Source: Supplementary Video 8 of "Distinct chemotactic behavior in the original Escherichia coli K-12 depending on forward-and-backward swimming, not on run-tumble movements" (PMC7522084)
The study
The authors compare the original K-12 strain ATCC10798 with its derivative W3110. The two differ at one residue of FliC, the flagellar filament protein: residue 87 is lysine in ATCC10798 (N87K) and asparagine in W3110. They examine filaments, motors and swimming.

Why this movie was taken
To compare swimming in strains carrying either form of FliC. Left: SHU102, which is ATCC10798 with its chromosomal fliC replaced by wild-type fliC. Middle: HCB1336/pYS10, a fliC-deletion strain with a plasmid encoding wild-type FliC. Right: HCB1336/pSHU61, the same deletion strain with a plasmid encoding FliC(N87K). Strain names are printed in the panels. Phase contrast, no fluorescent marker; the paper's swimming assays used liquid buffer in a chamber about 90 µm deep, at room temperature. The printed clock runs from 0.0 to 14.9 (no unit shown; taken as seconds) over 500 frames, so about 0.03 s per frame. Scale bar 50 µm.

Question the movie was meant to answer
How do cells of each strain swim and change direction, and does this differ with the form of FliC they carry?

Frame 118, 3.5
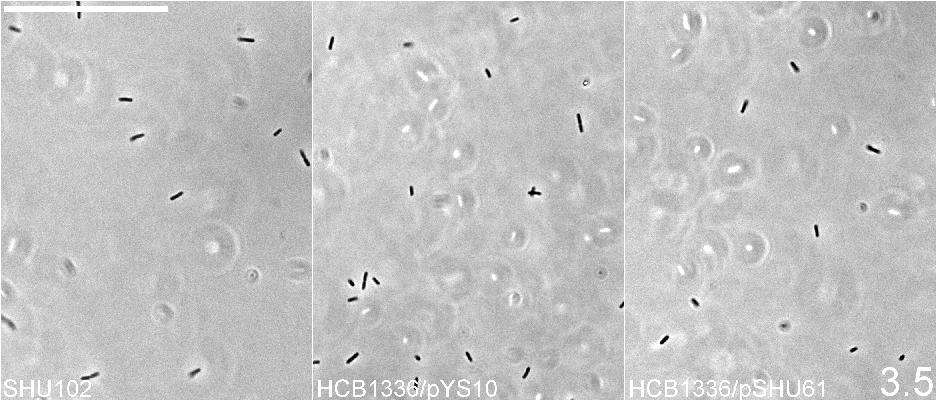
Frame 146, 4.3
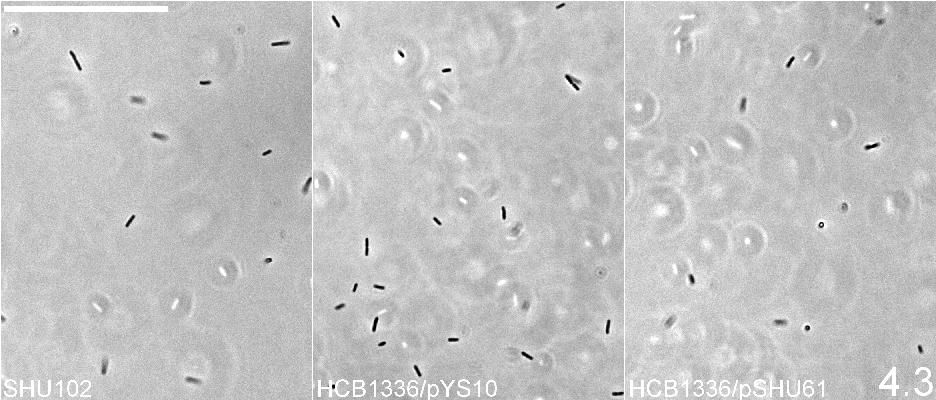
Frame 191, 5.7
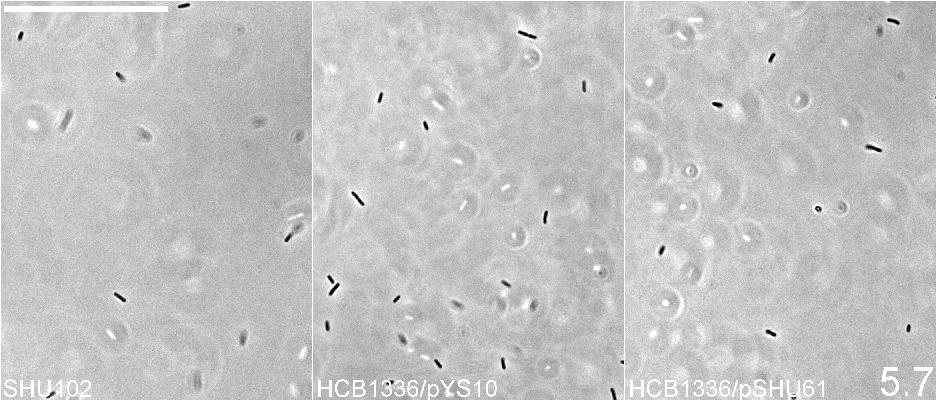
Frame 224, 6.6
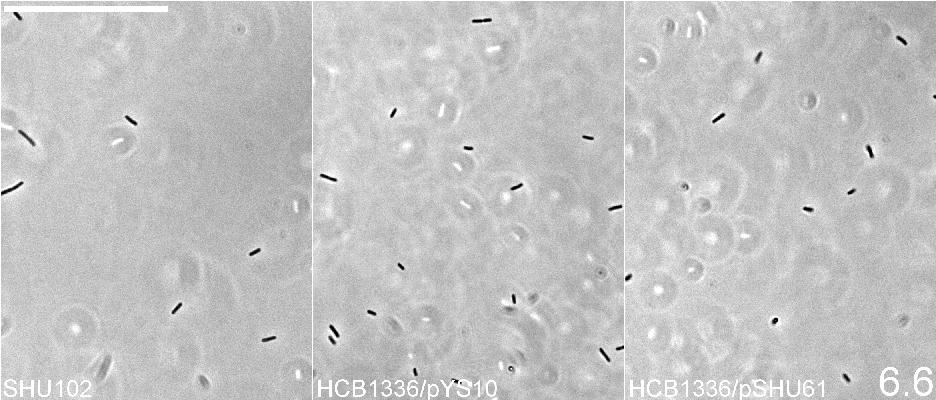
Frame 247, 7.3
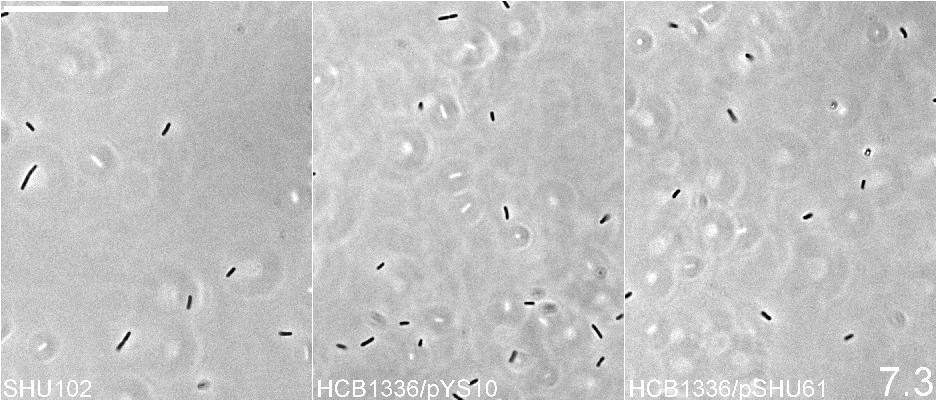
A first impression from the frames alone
N87K cells swim with the body rolling across the path at a steady rhythm, at up to near wild-type speed. Some N87K cells hold a nearly straight or gently curved course at 11-20 µm/s while the body lies across it. The fast ones come end-on about every 0.24-0.27 s. Repeated tumbles should be irregular and scatter the heading, so a working bundle whose thrust lies far off the long axis is likelier, with the body rolling at about four turns per second as counter-torque. One residue of FliC would then change how the body sits on its thrust axis rather than abolish propulsion. An altered filament helix is an inferred cause; filaments are not visible.

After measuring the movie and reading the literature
Mutant bacteria swim with bodies rolling crosswise
In E. coli carrying a one-residue flagellin change, 11 of 12 tracked swimming cells held the body well off the path, and 4 of the 12 rolled with a steady rhythm (three of them about three to four times per second on long runs), as if the propeller works but the body sits badly misaligned on it.

A swimming E. coli normally lies along its path. In the N87K panel most bodies do not: 11 of 12 tracked swimming cells sat more than 30° off the path, against 3 of 28 and 1 of 54 with wild-type FliC. Median angles were 47°, 13° and 8.5°, and the gap survives matching for body length.

A steady rhythm is rarer. Only 4 of 12 N87K cells were both crosswise and regular, one of them on four periods; four of the eight with enough periods failed, and one wild-type SHU102 track passed. The strong cases are three cells that followed smooth arcs for 2.6-8.4 s at 10-16 µm/s, swinging every 0.23-0.37 s with 8-24% variation. In two of the three, body length varied at twice the swing rate, the mark of a rod rolling on a wide cone, end-on twice per turn. The third did not show this. The first reader's four turns per second fits the fastest cell, but 0.24-0.27 s is the full turn, not the end-on interval.

The mechanism, an off-axis thrust with the body rolling in return, is well supported by the parent strain, which shares the residue. In Video 1, ATCC10798 bodies lay 45-80° off the path and W3110 bodies 4-14°, though only two of four testable runs were regular. Fig. 2a shows a body nearly perpendicular to its filament, and Videos 2 and 3 show bodies turning about a straight bundle, by eye. Tests not available: filaments on swimming pSHU61 cells, and a cheY deletion. That FliC is the cause rests on the plasmid pair: same host, equal filament number (3.1 and 3.2), different filament shape. Filaments and bodies are also somewhat shorter, and how a curly filament tilts the body is untested. Slow, irregular cells may owe much to motor switching.

Much is already in the paper. The Video 1 caption names cell-body rolling, Fig. 2a prints the crosswise body, and Fig. 4f draws N87K zigzags. Suppl. Figs 7-8 do not address it. Not found there are the angle, rate and regularity, or the long fast runs. Bundle-driven body wobble is known from Salmonella hook variants (PMC6126814). This is a real, large-amplitude case of a known kind, mostly visible in the source; what I add is a measurement on a few cells.

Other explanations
1. Tumbling or motor switching: under 5% for the three long runs (smooth arcs of 2.6-8.4 s, CV 0.08-0.24). Live for slower cells: 4 of the 8 N87K cells with enough periods are irregular. N87K motors switch about 1.2-1.4 per s when tethered (Suppl. Fig. 8).

2. Short bodies wobble more: contributes (rho -0.36 and -0.46 in wild type) but the gap persists at matched length.

3. Slow speed makes heading noisy: rejected as main cause. Fast cells 16 and 19 are at 56° and 61°; slow wild-type tracks are at 15-24°.

4. Fewer filaments: my earlier favourite alternative; now unlikely (about 10%) as the cause for pSHU61, because mean number equals pYS10. It may add to the parent-strain effect (about two against six filaments). Number on the imaged cells is unknown.

5. Shorter filaments, not helix shape: about 20%; not separable here.

6. Segmentation or linking artefact: rejected; visible by eye, largest step 0.92 µm in cell 19.

7. Aliasing of a faster spin: under 5%; turning is continuous, and Video 1 at twice the rate gives a similar period.

8. Deficient bundling, the paper's reading for many-filament cells: plausible for erratic cells, not for single straight bundles in Videos 2-3.

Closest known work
Nearest, opened: PMC7522084 (the source). Same mutation; names rolling, prints a crosswise body on its filament, and draws zigzag traces. Left as new: the angle (median 47° against 8-13°), the roll period and regularity in four cells, and that a few such cells make long fast runs.

Opened: PMC6126814, Salmonella hook-length variants. Bundles push the body off axis and cause wobble; body angular velocity rises and efficiency falls away from normal hook length. Same kind of mechanism; differs in using the hook, population averages, and no near-perpendicular body.

Abstract only: PMC3909247 (oscillatory and helical swimming of Pseudomonas aeruginosa), PMC4686982 (flagellar precession), PMC6356978 (two-flagella simulation). Six title/abstract searches gave no paper measuring crosswise rolling in curly-flagellin E. coli; this is a limited search.

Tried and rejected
Raw orientation spectra without removing heading were dominated by path turning; replaced by angle to path. Automated bundle angle failed: no usable frames in Video 3, 11 and 6 contaminated frames in Video 2, so bundle statements are by eye. The Video 3 body peak (5.9 Hz) comes from 0.75 s of noisy trace and carries little weight.

Against my reading: 4 of the 8 N87K cells with enough periods are irregular; cell 23 is aligned; one SHU102 track passes the crosswise-and-regular test; two other SHU102 and three pYS10 tracks are regular at small angles (13-24°), so regular rolling itself is not special to N87K. Cell 20 lacks the 2:1 signature. Angle-length correlation in cells 16, 19 and 20 is only 0.15-0.52. Length-minimum intervals are less regular (CV 0.29-0.70). Two of four testable Video 1 runs are irregular. My speeds and body lengths do not match the paper's.

